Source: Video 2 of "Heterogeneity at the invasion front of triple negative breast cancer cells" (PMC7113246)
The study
The authors grow human triple negative breast cancer cell lines and patient-derived xenograft cells as a three-dimensional mass ("tumoroid") in a channel molded in collagen gel, follow the cultures over days to weeks, and compare gene expression and protein staining between cell subpopulations separated by their position.

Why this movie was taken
It is part of the basic description of how each cell line behaves in the device. It shows one line, MDA-MB-231, untreated. About 100,000 cells were injected into one fluidic channel, which was then sealed; growth medium is perfused through an adjacent channel. The channel holding the cells runs roughly top to bottom, with collagen gel on both sides. Single panel, grayscale phase images, no fluorescent marker; brightness does not report any molecule. Seven frames, taken on days 0, 1, 2, 3, 4, 5 and 7 (the last interval is two days) and stacked in ImageJ. No clock or scale bar is printed; the scale is not given.

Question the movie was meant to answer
How do MDA-MB-231 cells distribute between the channel and the surrounding collagen over one week, how far from the channel are they found, and what form does the cell mass take?

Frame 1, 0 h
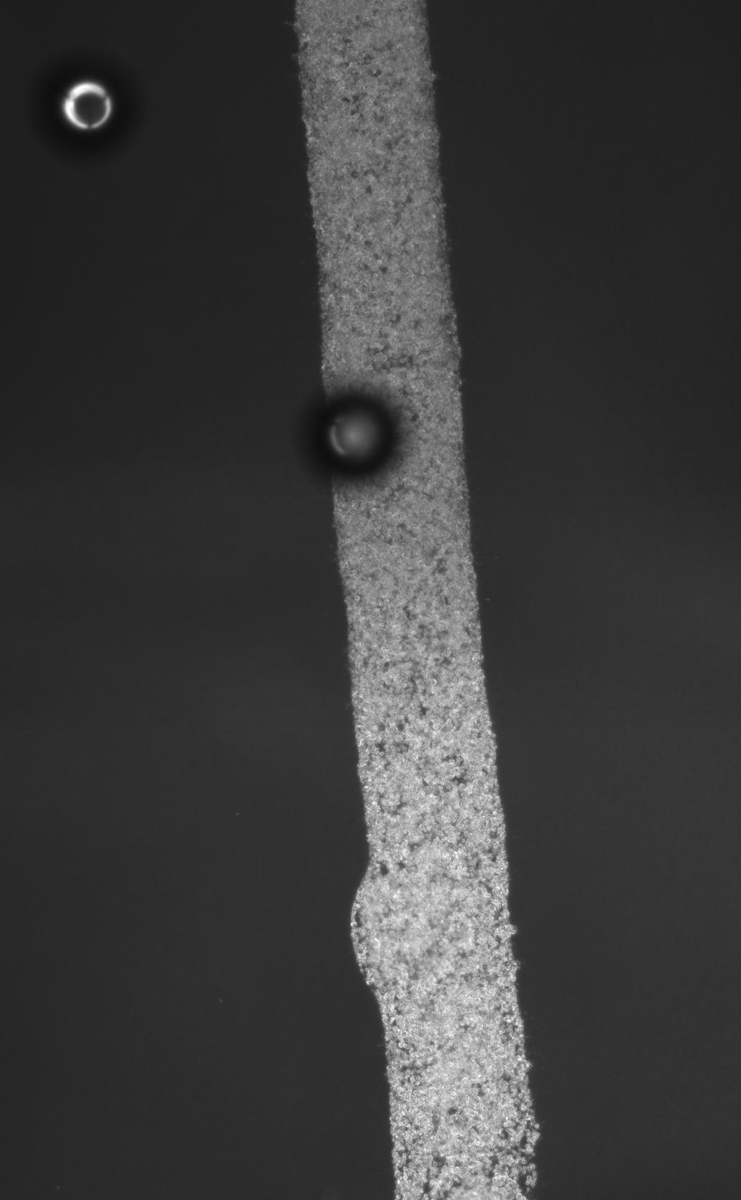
MDA-MB-231 cells have just been packed into a collagen-walled channel, and at day 0 they fill it as a dense suspension that has not yet become a tissue. The surrounding gel is a fibrillar matrix that they can grip, pull on and degrade. It also carries oxygen and nutrients from the perfused neighbouring channel by diffusion, so cells deep in the mass may be supplied less well than those at the wall.

This line is known from other work to be mesenchymal-like: it has little or no E-cadherin, holds together weakly, and can enter collagen I using integrins, actomyosin contraction and membrane-bound proteases such as MT1-MMP. The week of imaging therefore asks whether the cells stay and compact, disperse into the gel, or do both, and how far they get.

For now the molded wall sets the shape of the mass. The cells look like fine, rounded grains with small gaps between them, and the border is sharp, with no protrusions or strands resolved. The local bulge and the slightly ragged edge near one end probably reflect irregular molding or loading. The collagen on both sides appears essentially free of cells, giving a clean baseline, although a probable air bubble hides a short stretch of border.

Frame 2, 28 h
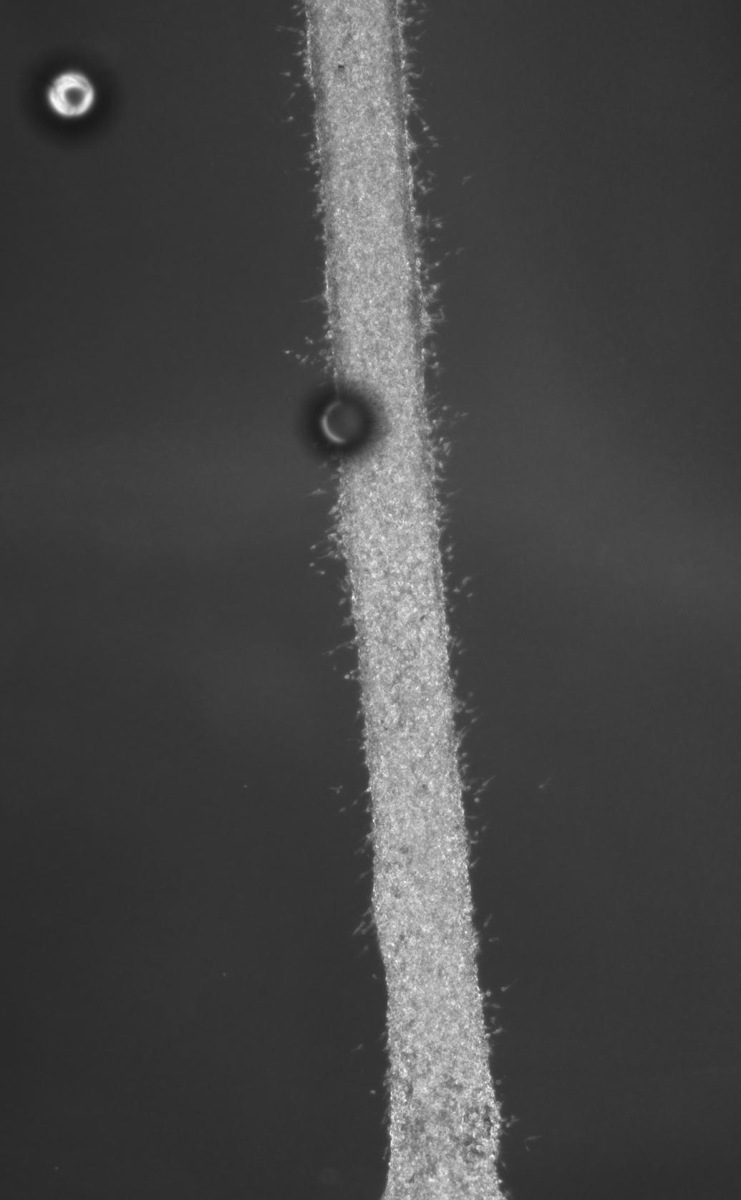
Within about a day, the MDA-MB-231 cells both consolidate and invade, and they pull the collagen in as they do so. The packed suspension has become a more continuous mass: most gaps between cells have closed, the bulge has flattened, and the column is about 30% narrower. The fine texture of the gel has shifted toward the mass from both sides by about as much as the column narrowed, so the channel wall has mostly closed in with the cells, not been left behind by them. Integrin grip and actomyosin contraction are the likely motor, since single MDA-MB-231 cells contract collagen around them (PMC3316584), though gel relaxation could add to it. Weak cell-cell adhesion has therefore not prevented compaction.

At the same time, border cells on both sides have become spindle-shaped and point outward, fringing most of the mass. A few lie apart in the gel, the farthest nearly one column width away. They leave singly rather than as strands, which fits mesenchymal migration, probably with MT1-MMP cutting paths through the fibres. Because the wall moved inward with the mass, these fringe cells are probably already in collagen. In the upper part, a thin bright line of cells with a faint dark stripe inside it marks the wall on both sides.

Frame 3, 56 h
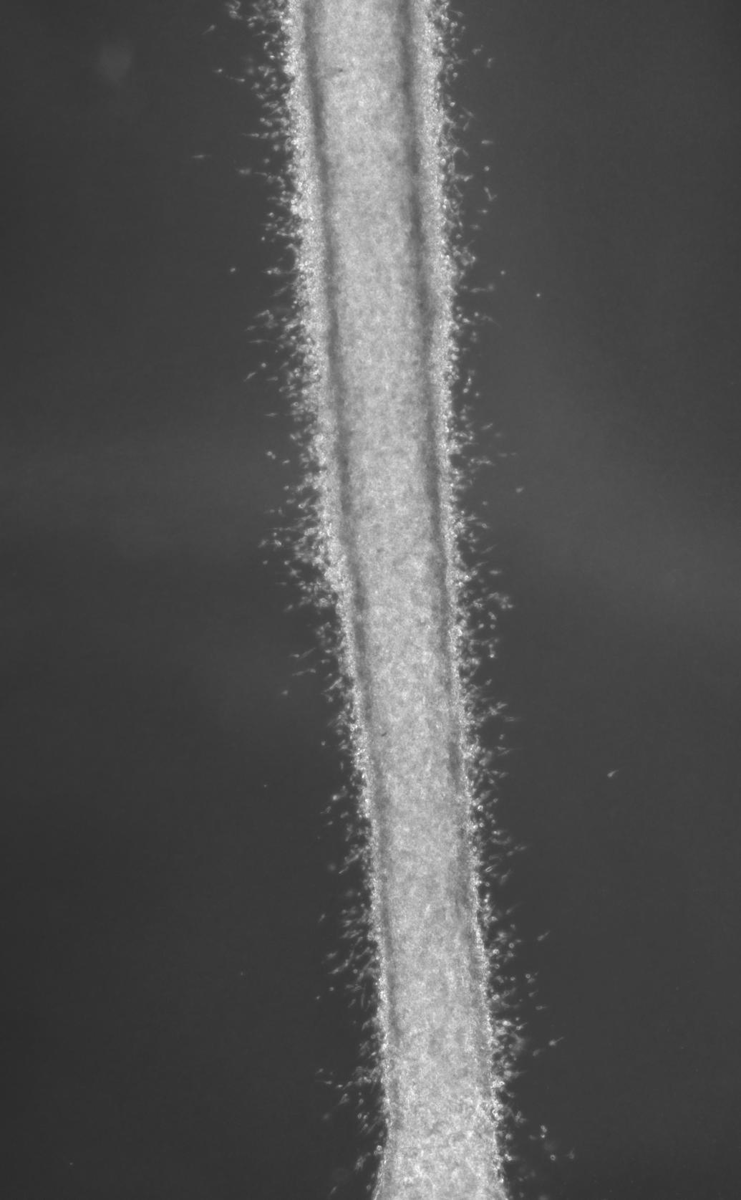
By day 2 (the label spaces the frames evenly), MDA-MB-231 cells have sorted into a compact core and a crowded outer rim with single invaders ahead of it. The core is only slightly narrower than the whole mass on day 1, so most narrowing came early. Its cells are harder to tell apart, which suggests tighter packing, though focus may contribute.

A dark band now separates core from rim along most of the length. It lies at about the position of the narrowed wall, already faintly outlined on day 1, so the core is probably the population still in the channel and the rim mostly cells that have entered the adjoining collagen. The band itself may be a cell-poor cleft, compacted matrix or shading at the core's curved edge. The rim could have grown by emigration, division or both, which these images cannot separate. It is thickest along the upper half.

Traction on the matrix continues: collagen on both sides has moved toward the mass by a total of about a third of a core width. The core hardly narrowed, so the collagen beside it is probably being compacted.

Many more spindle cells point outward individually, most within about one core width. One isolated cell is roughly one and a half widths out, probably the same leader seen ahead on that side the day before, so a few migrate much farther than the rest.

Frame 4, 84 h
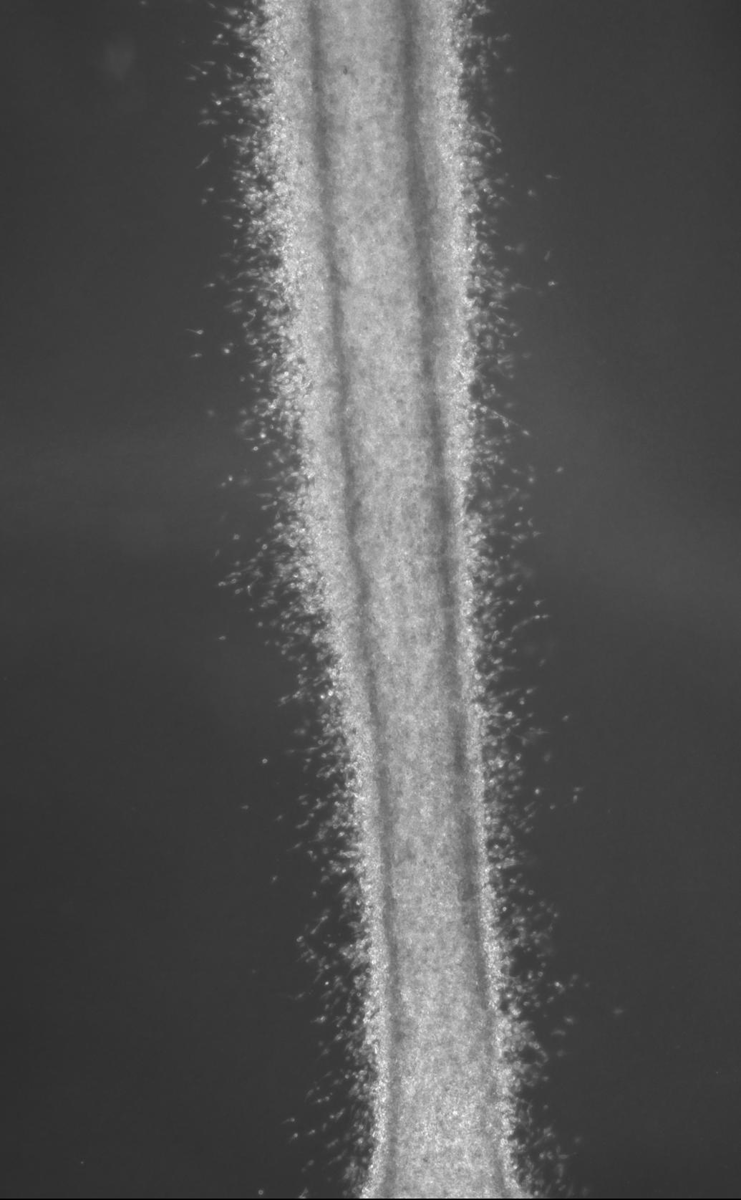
By day 3, MDA-MB-231 cells are mainly building up the outer population, while the compact core holds its width. Along the upper half the rim has roughly doubled in thickness on the left and grown by about half on the right. Its inner boundary has barely moved, so it is growing outward through the collagen. Cells leaving the core, division in the rim or both could supply it. The steady core argues against massive emptying, but a thinning in depth would not show here.

The dark separation now reaches further toward the lower end, so core and rim continue to part there, later than above.

The gel is still drawn toward the mass from both sides, though only about half as far as over the previous day, and on the lower left collagen nearer the cells moves more. That gradient is what pulling by the cells would produce. Invaders therefore advance outward through a matrix that is itself moving inward.

Ahead of the rim, single invaders are more numerous. In the upper half their front has advanced by nearly half a core width on the left and by about a quarter to a third on the right, and most remain within about one width. Movement remains mostly individual; one short file of cells could be following a shared track, perhaps opened by proteolysis.

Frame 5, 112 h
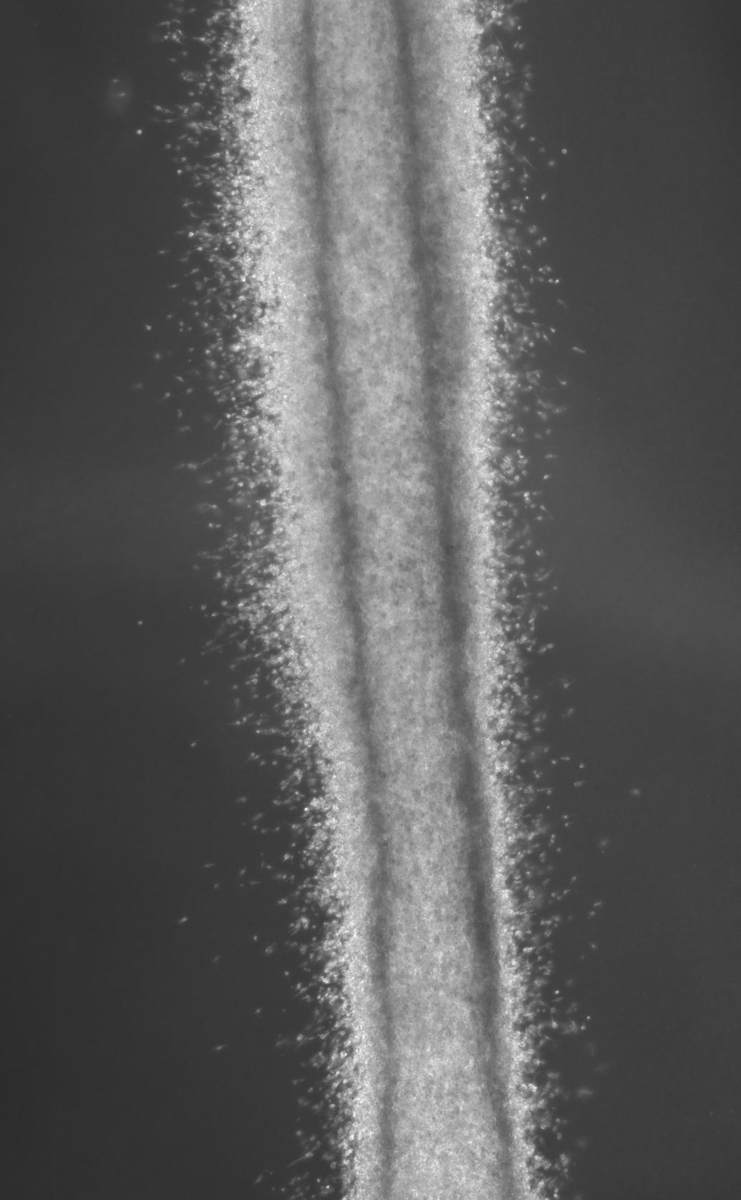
By day 4, MDA-MB-231 cells are still expanding outward into the collagen, so the two outer rims together are now wider than the core in the upper half. Each rim's outer edge has advanced there by roughly a quarter of a core width, and thickening is now clear in the lower half too. Collagen that held scattered invaders a day ago is filling up behind them, probably through both division and continued arrival of cells.

The inner rim has become smooth and its cells hard to separate, while discrete cells persist at the outer edge, suggesting a multilayered population behind a loose, migratory front. In the upper half that front moved out by about a third of a core width on both sides, with a few leaders going farther on the left, and cells still lead individually. The collagen ahead is still drawn inward, but by less than on any day so far.

The core keeps its width but looks more mottled and has become somewhat dimmer than the rim. Denser or thicker tissue that passes less light, small cell-poor spots, clustering or death in a poorly supplied interior are possible, and focus could also contribute. The dark separation now runs almost to the lower end.

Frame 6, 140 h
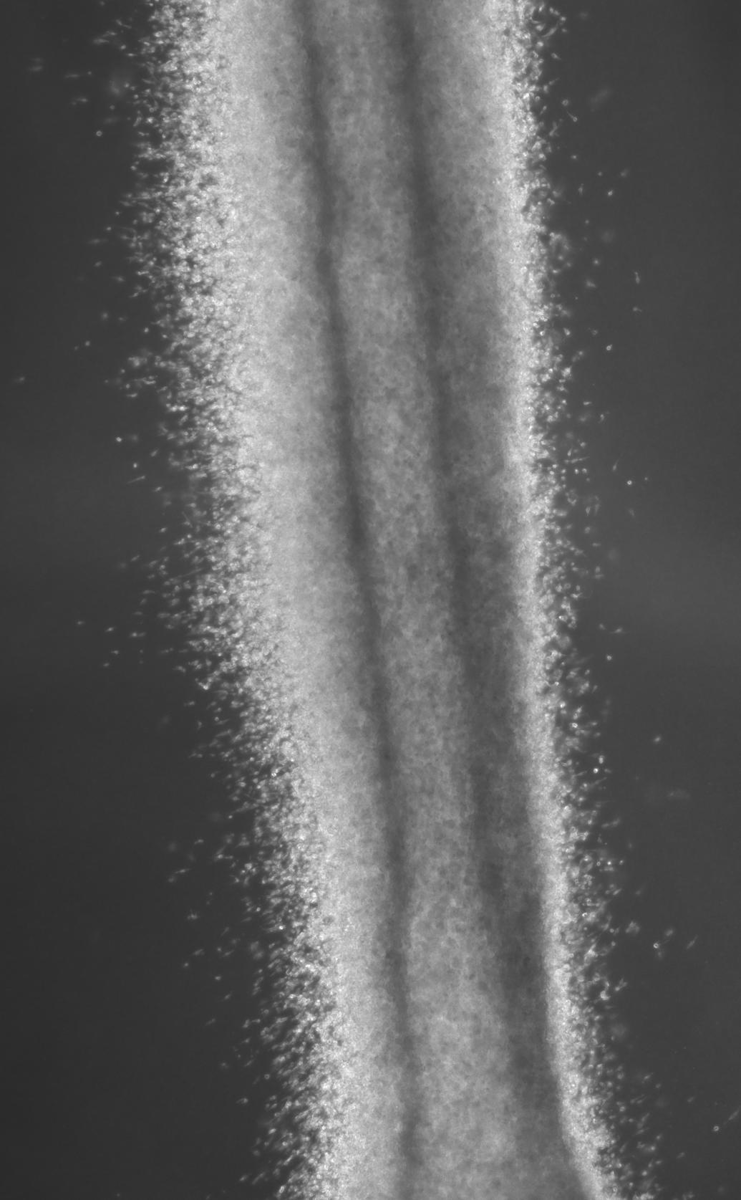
By day 5, MDA-MB-231 cells have turned more of the invaded collagen into densely occupied territory, the largest one-day widening so far: in the upper half the two rims together are now about twice the core's width. There the outer edge advanced by nearly two-thirds of a core width on the left and somewhat over a third on the right, with clear thickening in the lower half as well. Collagen ahead of the cells moved inward again, by about a quarter of a core width in total, so traction on the matrix continues.

On the upper left, former scattered invaders now form a crowded band of distinct cells. On the right the dense edge has moved into the former fringe, while a fringe of nearly as many single cells still runs ahead of it. Filling therefore keeps pace with leading migration there, probably through division behind the front plus continued arrival. A few single cells remain far ahead.

The core holds its width but has dimmed markedly, to about half the rim's brightness above background, along its whole visible length. The inner rim on the right has dimmed too. Light lost in a thicker, denser mass, including cells now above and below the channel, could explain this, as could death or loss of cells in a poorly supplied interior; the images do not decide. On the lower right, the dark separation merges into this broad dim inner rim, so the band may not be simply an empty gap.

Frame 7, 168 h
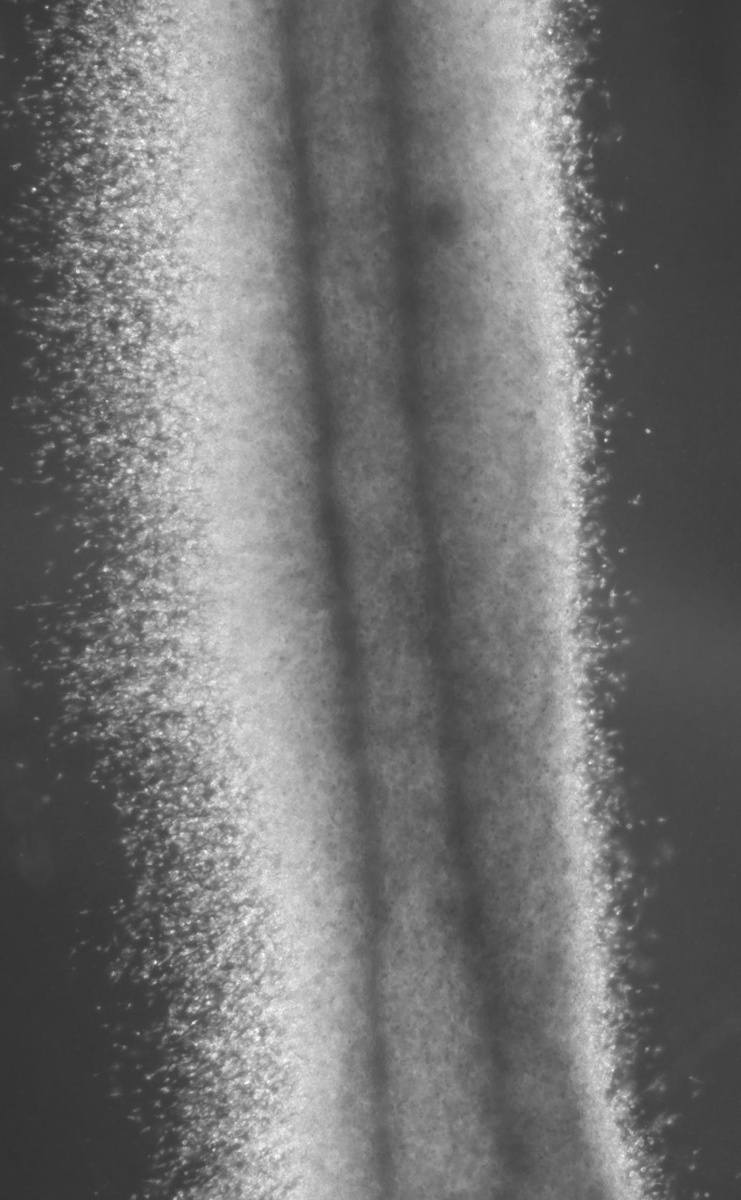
By day 7, two real days after the previous frame, MDA-MB-231 cells have made the invaded collagen the dominant territory. In the upper half the two dense rims together are about three core widths across, while the core keeps its width. Measured from the core, the dense edge there has advanced by about 0.6 of a core width on each side over the two days. Expansion thus continues steadily, but no faster per day than over the day before, when the left side gained about as much in a single day.

The sides differ in form more than in rate. On the left, a broad zone of separate, outward-pointing cells precedes the dense rim and has itself widened; on the right, the rim is compact with a short fringe and few cells ahead. Unequal supply, fluid pressure or collagen structure could explain this. Some left invaders approach the field edge, so maximum reach may be underestimated.

The core has dimmed further, to about a third of the outer rim's brightness above background, and brightness now falls gradually from the outer rim inward. The dim lower-right region shows mottled, cell-like texture outside a clearer dark separation, favouring occupied rim there over an empty gap. The dimming therefore fits a thick, optically dense mass at least in part, but death or loss of cells deep inside remains possible. Proliferation probably sustains the expansion, with continued invasion, but core viability and emigration remain unresolved.

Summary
MDA-MB-231 cells turn from a packed suspension into a persistent core surrounded by a growing invasive population, while drawing the collagen toward themselves. On day 0 they fill the channel up to its sharp wall. By day 1 the column is about 30% narrower. The gel texture moves inward by about the same amount, so the wall closes in with the cells, and spindle-shaped cells at the border already point into the collagen. By day 2 a dark band near this narrowed wall separates the core from a crowded rim led by single cells.

From days 3 to 5 the rim thickens outward and fills collagen that scouts had entered earlier, reaching about twice the core's width (both sides combined) in the upper half by day 5. The gel is still drawn inward over these days. By day 7 the dense rims total about three core widths, with a broad loose front on the left and a compact one on the right.

Individual mesenchymal migration, probably aided by MT1-MMP, opens the territory; division and further arrivals probably fill it. The core hardly changes width after day 2 but dims steadily from day 3, to about a third of the rim's brightness above background by day 7. Its viability and contribution to the rim are unknown.

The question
The movie answers this partly. Cells leave the channel on both sides along its whole visible length. A narrowed core remains inside, and by day 7 more of the imaged area holds cells outside the core than within it (days 2, 3, 5 and 7).

On day 7 the main front in the upper half lies roughly two original channel widths beyond the narrowed wall on the left and about one and a half on the right. A few cells were already that far out on day 5. Without a scale these are relative distances, and the left field edge may cut off the farthest cells. Because the collagen moved inward meanwhile, cells travelled farther through the matrix than their final positions suggest.

The mass is a compact core with a dense rim and a fringe of mostly single cells. Cell counts and depth remain unmeasured.

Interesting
1. The collagen converges on the mass every day to day 5, by about 0.9 original channel widths in total (both sides). Cell traction is the likely cause; gel relaxation is possible. Tracking beads in the gel with and without a myosin inhibitor, plus a cell-free channel, would test this. The dark bands near the narrowed wall persist, but could be a cleft, compacted collagen or shading; confocal sections with nuclear and collagen labels would tell.

2. The left front is broad and loose, the right compact, especially on day 7. The asymmetry is clear, its cause a guess: nutrient supply, interstitial pressure or uneven collagen. In an earlier, similar device, prostate cancer cells had gone farther on the unperfused side by three weeks (PMC5589910). Switching the perfused side and imaging the fibres would test these.

3. The core keeps its width but dims while the rim stays bright. The core of SUM149 cells in Supplementary Video 1 also turns dark, so this is not unique to this line. Light loss in a denser mass or interior death could explain it. In the earlier device, prostate tumoroids had Ki-67 staining mainly at the collagen interface and in invading cells, and one of the two lines had debris inside (PMC5589910), which would fit a self-sustaining rim. Photoconverting core cells, EdU labelling and staining for hypoxia and death would show it here.

